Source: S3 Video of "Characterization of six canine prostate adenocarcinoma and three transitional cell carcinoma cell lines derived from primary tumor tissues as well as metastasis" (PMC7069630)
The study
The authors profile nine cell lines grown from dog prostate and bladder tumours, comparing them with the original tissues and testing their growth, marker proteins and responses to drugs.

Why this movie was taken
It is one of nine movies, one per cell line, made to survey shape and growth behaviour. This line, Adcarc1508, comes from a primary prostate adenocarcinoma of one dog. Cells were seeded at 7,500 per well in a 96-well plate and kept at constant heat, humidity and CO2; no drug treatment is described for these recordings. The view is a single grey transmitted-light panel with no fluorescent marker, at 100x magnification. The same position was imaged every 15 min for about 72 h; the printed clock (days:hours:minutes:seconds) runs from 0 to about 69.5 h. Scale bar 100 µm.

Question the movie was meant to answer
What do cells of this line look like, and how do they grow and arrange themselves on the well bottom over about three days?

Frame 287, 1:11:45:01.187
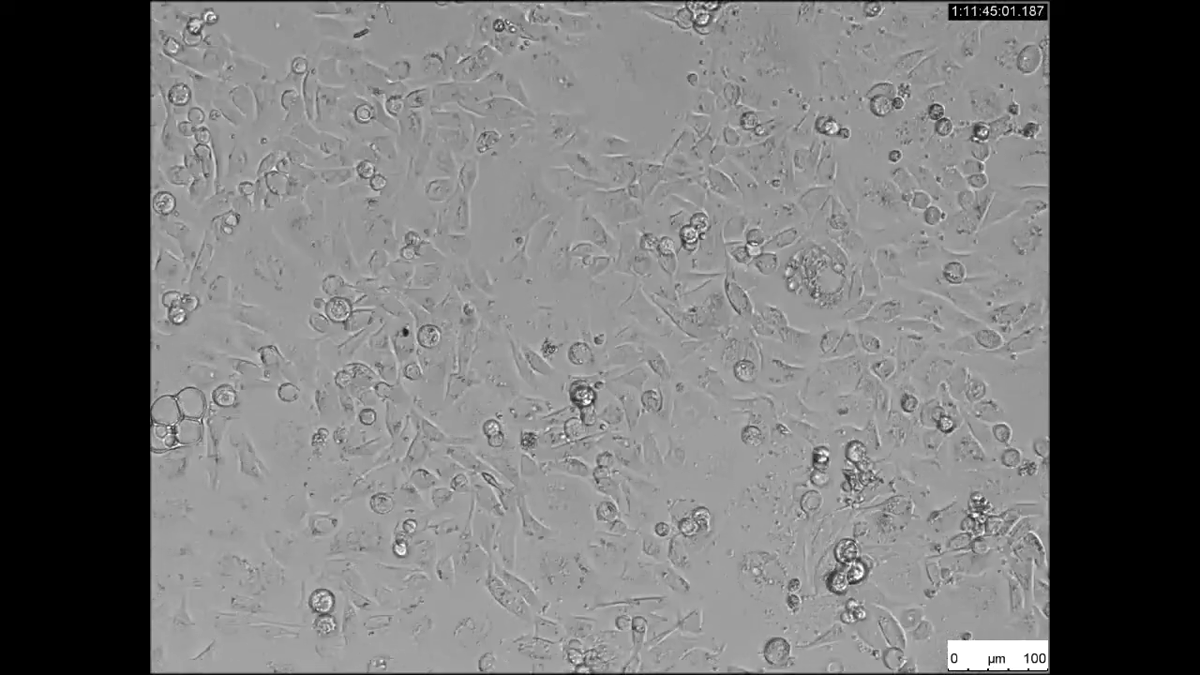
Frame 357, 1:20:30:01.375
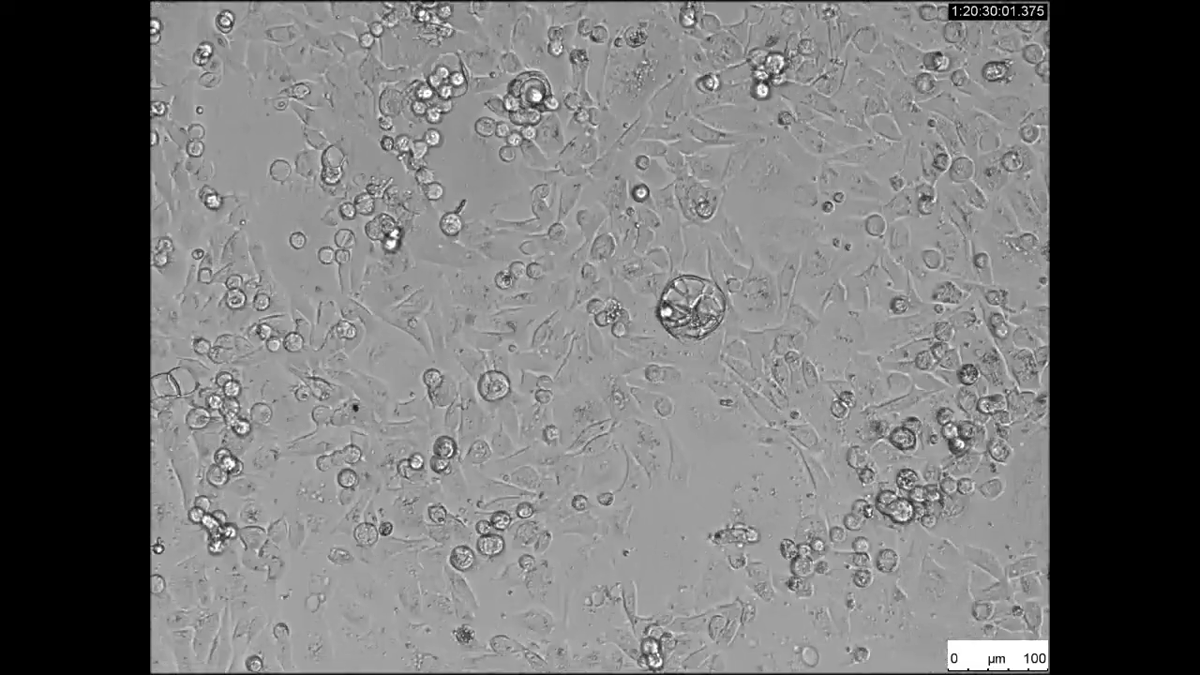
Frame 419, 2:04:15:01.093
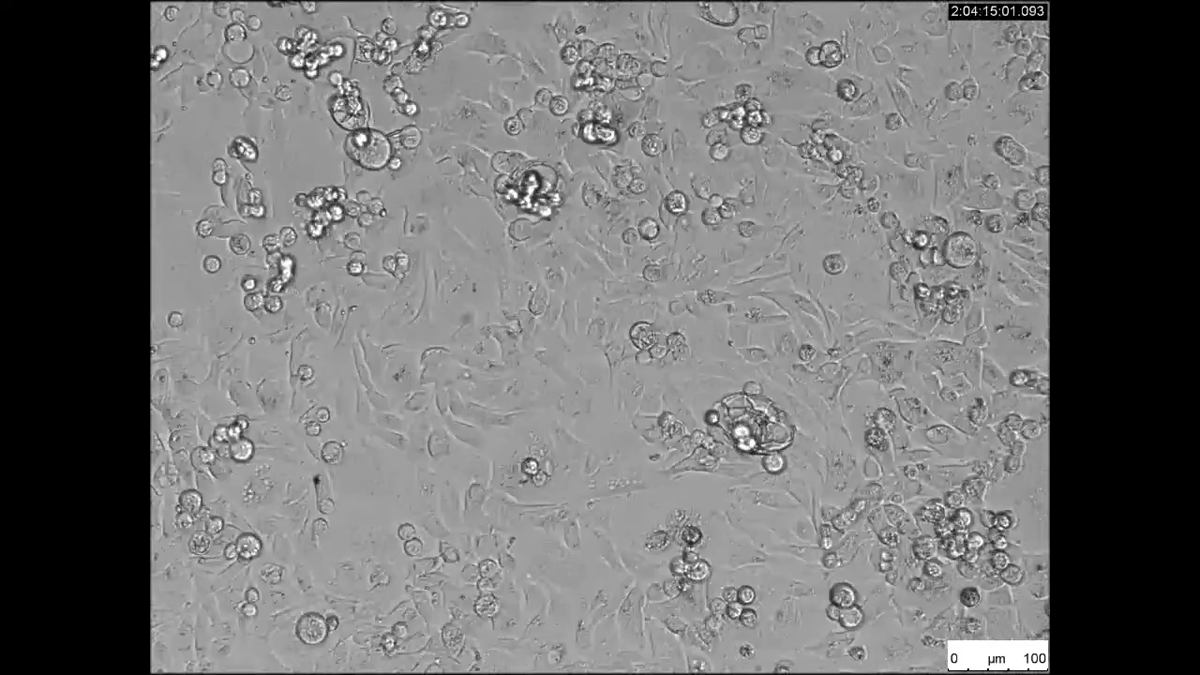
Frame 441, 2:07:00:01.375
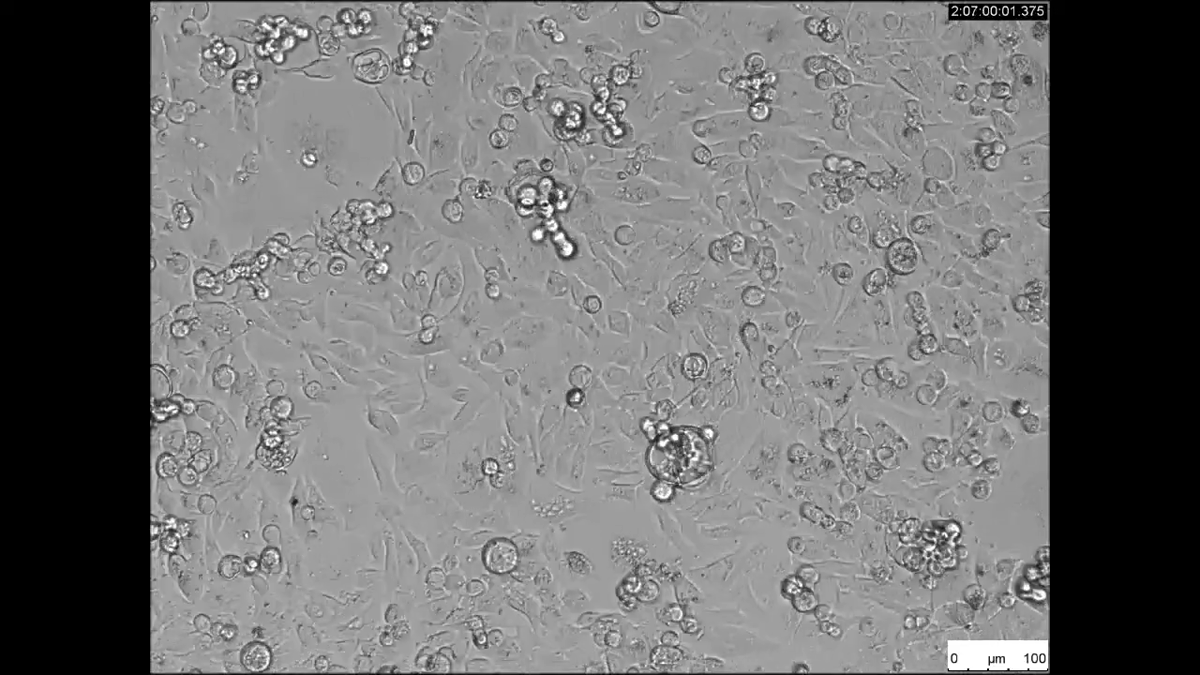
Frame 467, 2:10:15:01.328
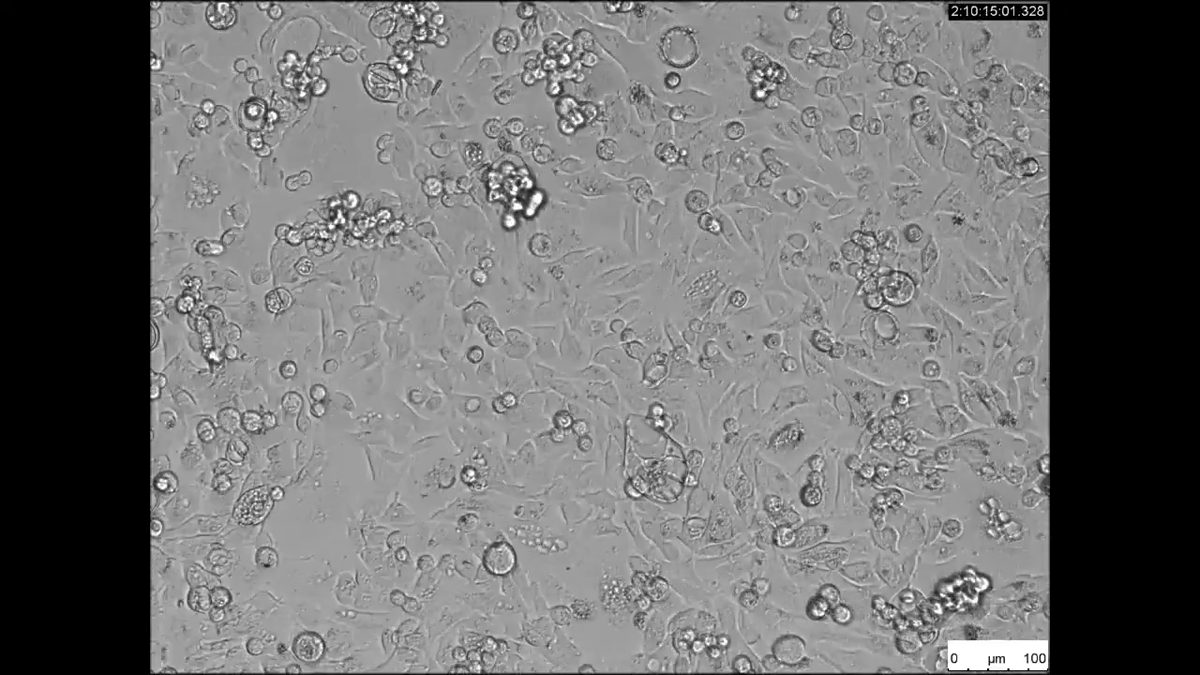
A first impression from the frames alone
A flat granular cell turns into a septate multi-chambered body, then cycles between stretched and round for about a day. Seen: a broad cell with granules around a clear centre (35:45) gained rim vacuoles, then block-like side chambers (about 39-42 h), and by 44:30 was a sphere about 65 µm wide with radiating septa. It later became tall and straight-sided (58:15), round (63:00), angular (64:30) and round again (69:30), with clear spaces intact. Known: extreme vacuolation usually ends in rounding and death. Inferred: this cell keeps traction and a pressure-bearing wall around giant vacuoles. The background mentions no vacuolation or drug, so a spontaneous, tolerated state is unexpected. Regulatory volume change and renewed adhesion could both drive the shape cycle.

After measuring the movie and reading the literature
Vacuole-filled tumour giants last and change shape
In an untreated dog prostate cancer line, three ballooned, vacuole-filled bodies each lasted 16 hours or more without bursting in view; two of them kept switching between stretched and round shapes, and one of those was filmed starting as a flat granular cell.

What cannot be tested here comes first: there is no membrane, nuclear, fluid-uptake or viability dye, so vacuole identity, fusion, life and wall pressure remain open.

The event itself is real. A broad, flat, granular cell at 30-32 h gains a clear vacuole near 33 h, rim vacuoles by 37 h, block-like chambers at 39-42 h and is a septate sphere about 67 um across at 44.75 h. It then alternates irregularly between boxy or stretched and round until 69.5 h. Frames are continuous apart from each being stored twice.

The clear spaces do not stay intact. Many sectors become 3-4 chambers and then one dominant chamber by 67.5 h. Viewing every distinct image in two windows shows septa thinning and moving, but no septum is caught breaking, so merging is an inference.

Three giants in this movie could be followed. All three last 16 h or more without rupture in view. Two of three change shape repeatedly: the focal body and a one-chamber ring cell, whose aspect ratio ran 1.05-1.69 in 65 of 66 images while it put out tails. The third speaks against a general rule. It grew steadily, from about 1475 to 2636 um2 in 15.75 h, but stayed near-round (aspect ratio 1.08-1.24) and kept its chambers. Only one of three was filmed from a flat origin, and only one of three went from many chambers to one. Giant bodies also appear in two of five other movies opened, both metastatic lines.

Retained traction is likely for the ring cell. For the focal body it is unproven: its movement follows the neighbours (correlation about 0.9, partly field shift) and its corners often lie at attached round cells. Ring travel is rough, because only two drift specks survived and they disagree. A cluster of cells is less likely because one flat outline comes first, but nuclei are not resolved.

The paper already reports vacuoles and few large multinucleated cells in this line. Fig 1 shows clear holes, S1 Fig one very large nucleus, and Fig 2 vacuoles in a bladder line. I found no time course. The nearest opened paper describes vacuoles merging into one giant, survival-promoting vacuole, but in detached, actin-disrupted breast cells; a review says giant vacuoles can arise spontaneously. What is left as new is one untreated, attached cell filmed through that course, plus persistence in two others: a new case of a known kind.

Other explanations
1. Dead or dying body shaped from outside: about 15%. For: co-motion and corners at attached cells. Against: over a day with rearranging chambers and no collapse. A living body deformed passively by neighbours is not excluded (about 40% for the focal shapes). 
2. Several cells around gaps, or a cyst/dome: about 15%. For: round cells collect on and over the rim; the line piles up; nuclei unresolved. Against: one flat granular outline is followed into the septate state. 
3. Engulfed-cell vacuoles: about 5-10%. For: bright spheres seem to lie within chambers at 60-63 h; such vacuoles persist in senescent MCF7. Against: vacuoles arise among granules before a sphere is seen inside. 
4. Imaging artefact: under 3%. Rivals overlap, so these do not sum with the main reading.

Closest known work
Nearest: PMC11542918 (passages opened): small vacuoles coalesce into a giant unilocular vacuole, aiding survival and reversible on re-adhesion; but in detached, actin-disrupted MCF-10A, and adherent cells did not form it. Left as new: an untreated, attached carcinoma cell filmed through this course (1 cell), and persistence with motion in a second. 
PMC7069630 (source, opened): static vacuoles and large cells; no dynamics in what I read. 
PMC10669708 (passages opened): doxorubicin-senescent MCF7 live 15-20 h with a huge vacuole after engulfment; differs in drug and origin. 
PMC7948989 (passages opened): macropinocytic vacuoles support survival of senescent cells; induced. 
PMC5342458 (review passages opened): giant vacuoles can arise spontaneously; may be transient or irreversible. 
PMC3118192, PMC4262459 (search abstracts only): methuosis ending in rupture; giant lysosomes in liver cancer lines. PMC4329815 (word search, no match; abstract only). PMC7189542 (no match).

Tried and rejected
Focal template tracking drifted (scores 0.2-0.7). Automatic focal outlines failed on angular frames, so no area curve is claimed. Ring rows of a check used misplaced boxes; replaced by a check. Left-body segmentation of a check caught the black margin; redone with the margin excluded. Phase-correlation drift read zero in y and was not used. Of 210 candidate specks only 2 survived tracking, so drift is poorly known. Optical flow recovered a known 3,4 px shift but cannot tell stage shift from neighbours' pull. Claim dropped: that every giant of the line shape-cycles or merges its chambers; the left body contradicts it.

